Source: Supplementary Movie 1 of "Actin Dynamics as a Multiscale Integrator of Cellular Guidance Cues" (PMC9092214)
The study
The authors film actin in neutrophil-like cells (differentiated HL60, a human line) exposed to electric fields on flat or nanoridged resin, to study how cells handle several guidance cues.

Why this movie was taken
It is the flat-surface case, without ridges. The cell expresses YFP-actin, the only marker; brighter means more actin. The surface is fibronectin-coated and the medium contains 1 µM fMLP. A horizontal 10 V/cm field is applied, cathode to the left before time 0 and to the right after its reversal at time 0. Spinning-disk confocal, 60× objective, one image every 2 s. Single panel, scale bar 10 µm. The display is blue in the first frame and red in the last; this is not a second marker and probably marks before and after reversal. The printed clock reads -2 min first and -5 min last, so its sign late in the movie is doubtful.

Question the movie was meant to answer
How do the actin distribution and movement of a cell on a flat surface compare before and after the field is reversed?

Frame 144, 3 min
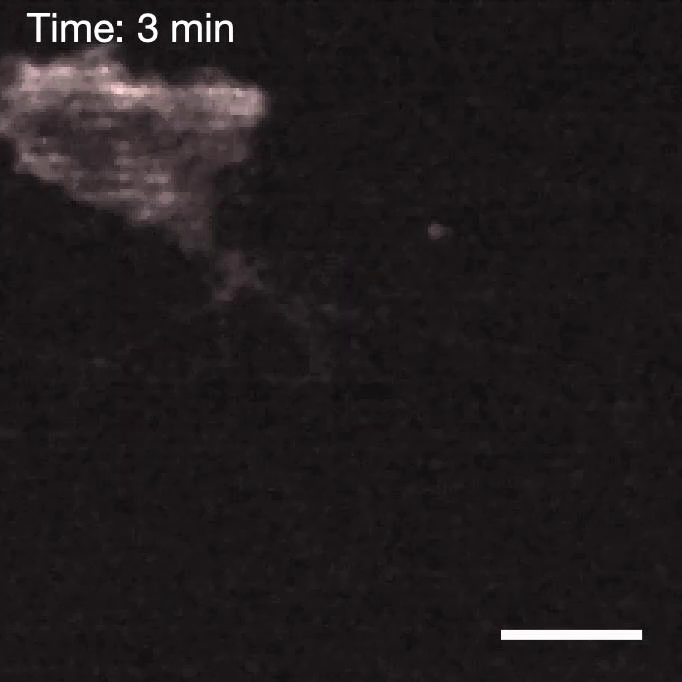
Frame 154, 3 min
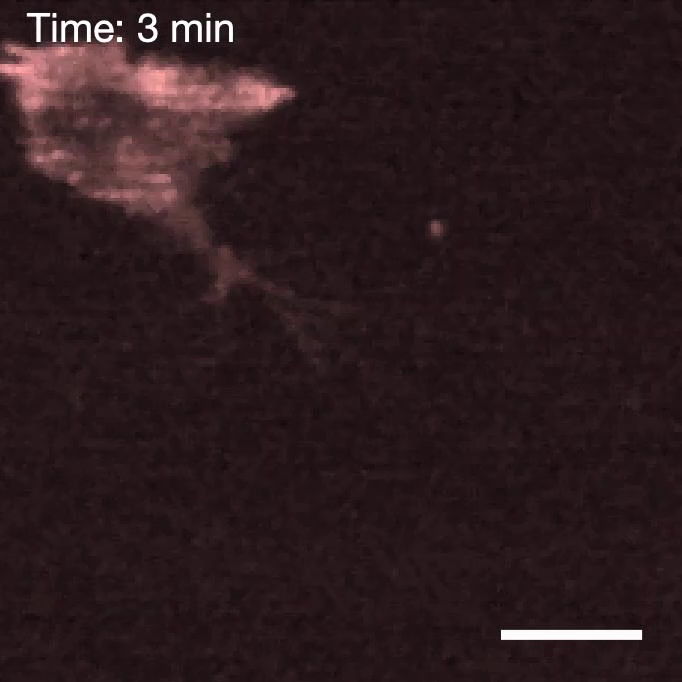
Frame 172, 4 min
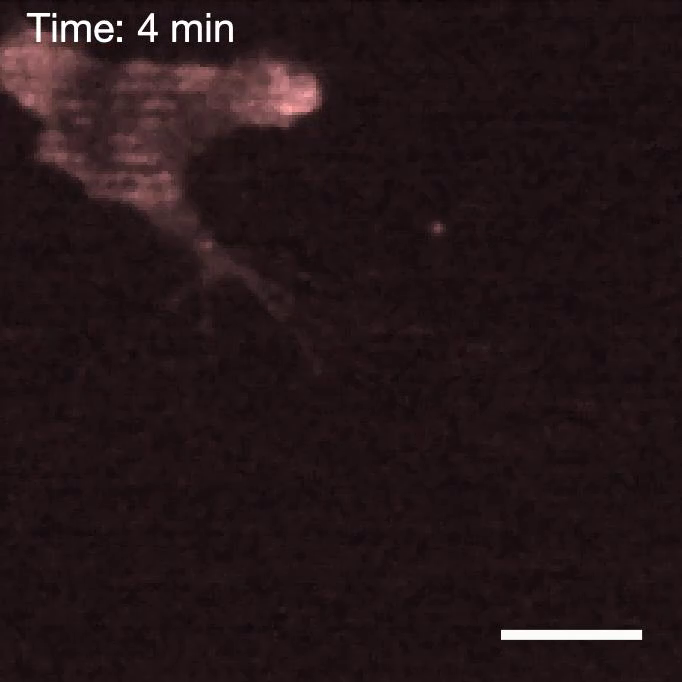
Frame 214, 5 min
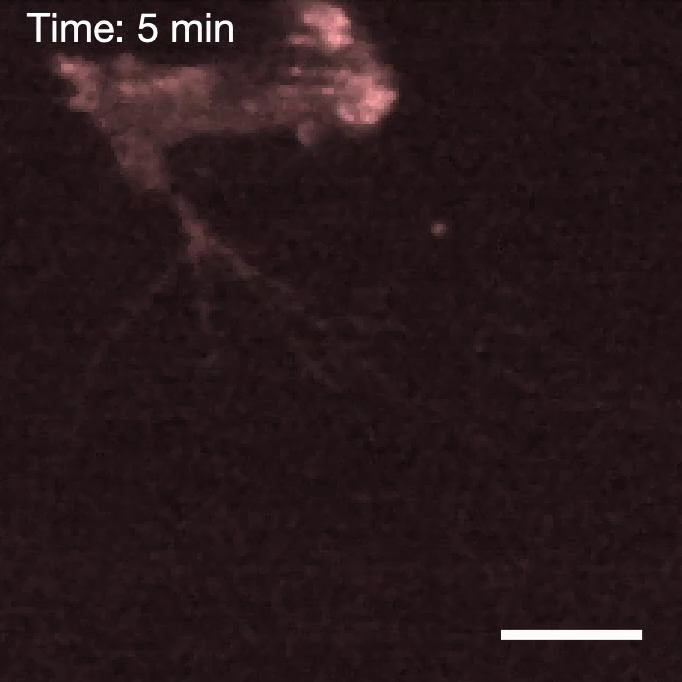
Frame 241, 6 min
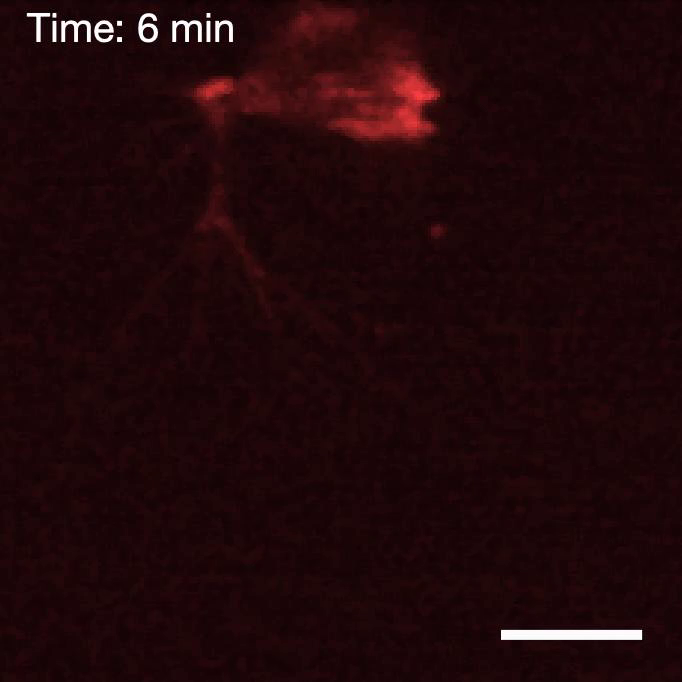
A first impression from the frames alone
Reversal passes through a state with two fronts at opposite ends of one ridge-aligned actin zone; the old front collapses only after the new one is advancing. Frames: about 3 min after reversal the upper corner sharpens and extends toward the new cathode while the old-cathode shoulder stays actin-rich. Both ends coexist until about 4-5 min. The old end then dims and retracts while the new lobe keeps advancing. The new front grows from the far end of an actin band that already ran along the field axis, not from the tethered rear. Established: reversing neutrophil-like cells are often described as U-turning with one front, and secondary fronts are normally suppressed. Inference: ridges parallel to the field may provide a standing two-ended axis, so reversal selects the other end. Growth of one end may suppress the other through membrane tension or shared Rac/WAVE.

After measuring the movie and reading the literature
Old cell front lingers after new one grows
In 2 of 2 cells filmed on fine ridges, and not in the 1 cell on a flat surface, flipping the electric field produced a front on the new side before the old front collapsed, a sequence that the paper largely describes and a related study had measured in giant amoebae.

A crawling neutrophil usually has one front. The first reader saw this cell, after the field was flipped, hold two fronts and drop the old one only after the new one was moving. For the upper part of this one cell that order is right. The corner facing the new cathode starts to advance about 2.5 min after reversal; the old shoulder fades from about 4.2 min and collapses quickly at about 5 min. A bead stays nearly still, so drift is not the cause.

Several measurements go against the wording. Opposed actin-rich zones were already there in 20 of 20 sampled frames before reversal, so reversal did not create the two-zone state; it set one zone moving. The lower half of the old side withdrew around 2 min, before the corner advanced. The old tip is outside the image for most of the overlap. The upper band is not a standing axis but patches that merge.

The proposed reason, that ridges parallel to the field supply a two-ended axis, is not supported. In the 1 cell on perpendicular ridges a new front appears within half a minute on the new side and coexists with the old one for about a minute, though that cell had one front beforehand. In the 1 flat cell a single front turns. So the order is seen in 2 of 2 ridge cells and 0 of 1 flat cell: compatible with ridges loosening the coupling between actin patches, far too few to show it. Tension or shared Rac/WAVE is untested, and the new end does not speed up when the old one lets go.

All five figures were opened. Figure 1D shows that this file is the parallel-ridge cell, not the flat one. The paper plots this cell and says its clusters responded independently, those on the old side disappearing after several minutes and those on the new side persisting. It states for the perpendicular cell that the new waves were isolated from the old front. The nearest other study, on giant amoebae on ridges, reports new-side waves within 3 min and slower shutdown of the old side; HL60 cells in channels show the same order for Cdc42 and late loss of one competing front.

The finding is sound in part and already explained. A travelling patch that might feed the new front is a weak hint from one cell: two trackers disagree after frame 151 and the patch crosses ridges.

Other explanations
1. Parallel ridges give a standing two-ended axis and reversal selects the far end (first reader). About 10%. For: the new arm extends along the ridges, and opposed zones existed before reversal. Against: 1 of 1 perpendicular-ridge cell makes a clearer second front across its ridges; the band is assembled from patches.
2. The new front suppresses the old one through tension or shared Rac/WAVE, as a contributing cause. About 30%, untested (no reporter, no perturbation). For: the old end fails as the cell is stretched, as in HL60 cells with two fronts in branched channels. Against: the new end does not speed up when the old one lets go (2.5 um/min in frames 211-225, 5.0 in 180-200); slow switch-off by the field alone fits the timing.
3. Ordinary fragmented turn, with patches carried along the upper margin and the left shoulder last to follow. About 30%, overlapping with the best explanation. For: a patch moves right while the edge ahead is still, rightward flow of 2-3 um/min from +2.2 min. Against: the two angular maxima stay separate and do not sweep.
4. Image artefact as the cause of the order. Under 5% for the new-corner advance; rather higher for the old-end timing because of cropping.

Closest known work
Nearest: PMC9092214 (source, opened): same cell, same contrast of ridges with flat; lacks only the onset and collapse times.
PMC8942472 (eLife 2022, opened in passages): giant Dictyostelium, 20 V/cm; new waves near the new cathode within 3 min, complete inhibition near the old front took longer, 'two distinct processes with different timescales'; direct switch on ridges, U-turn on flat. Same order, different species.
PMC8595366 (opened in passages): HL60 in channels, rear stimulation; Cdc42 rises at the new end at once and falls at the old front later.
PMC10150694 (opened in passages): HL60 in branched channels; two fronts coexist, the cell stretches, one retracts late.
PMC10553818 (opened in passages): HL60 stimulated at the back make U-turns or depolarize.
PMC4900667 (abstract in search only, checks, not opened): tension limits secondary fronts.
Left as new: two time points in one cell, and a weak hint about a moving patch.

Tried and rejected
Drift or display scaling as the cause. Lasting dimming of the upper old shoulder before the corner advances: not seen, only a dip and recovery, though the lower-left edge withdraws early. Old-end collapse speeding the new end: not seen. Parallel ridges as a requirement: rejected by 1 perpendicular cell. The claim that two opposed zones are a consequence of reversal: rejected for this cell. Counting angular maxima as a two-front test: rejected, since the flat cell also gives two maxima (for example 97 and 337 deg, frames 157-181), apparently the ends of one arc; connected bright zones were counted instead. Later part of the patch track (after about frame 151): withdrawn, two trackers disagree.

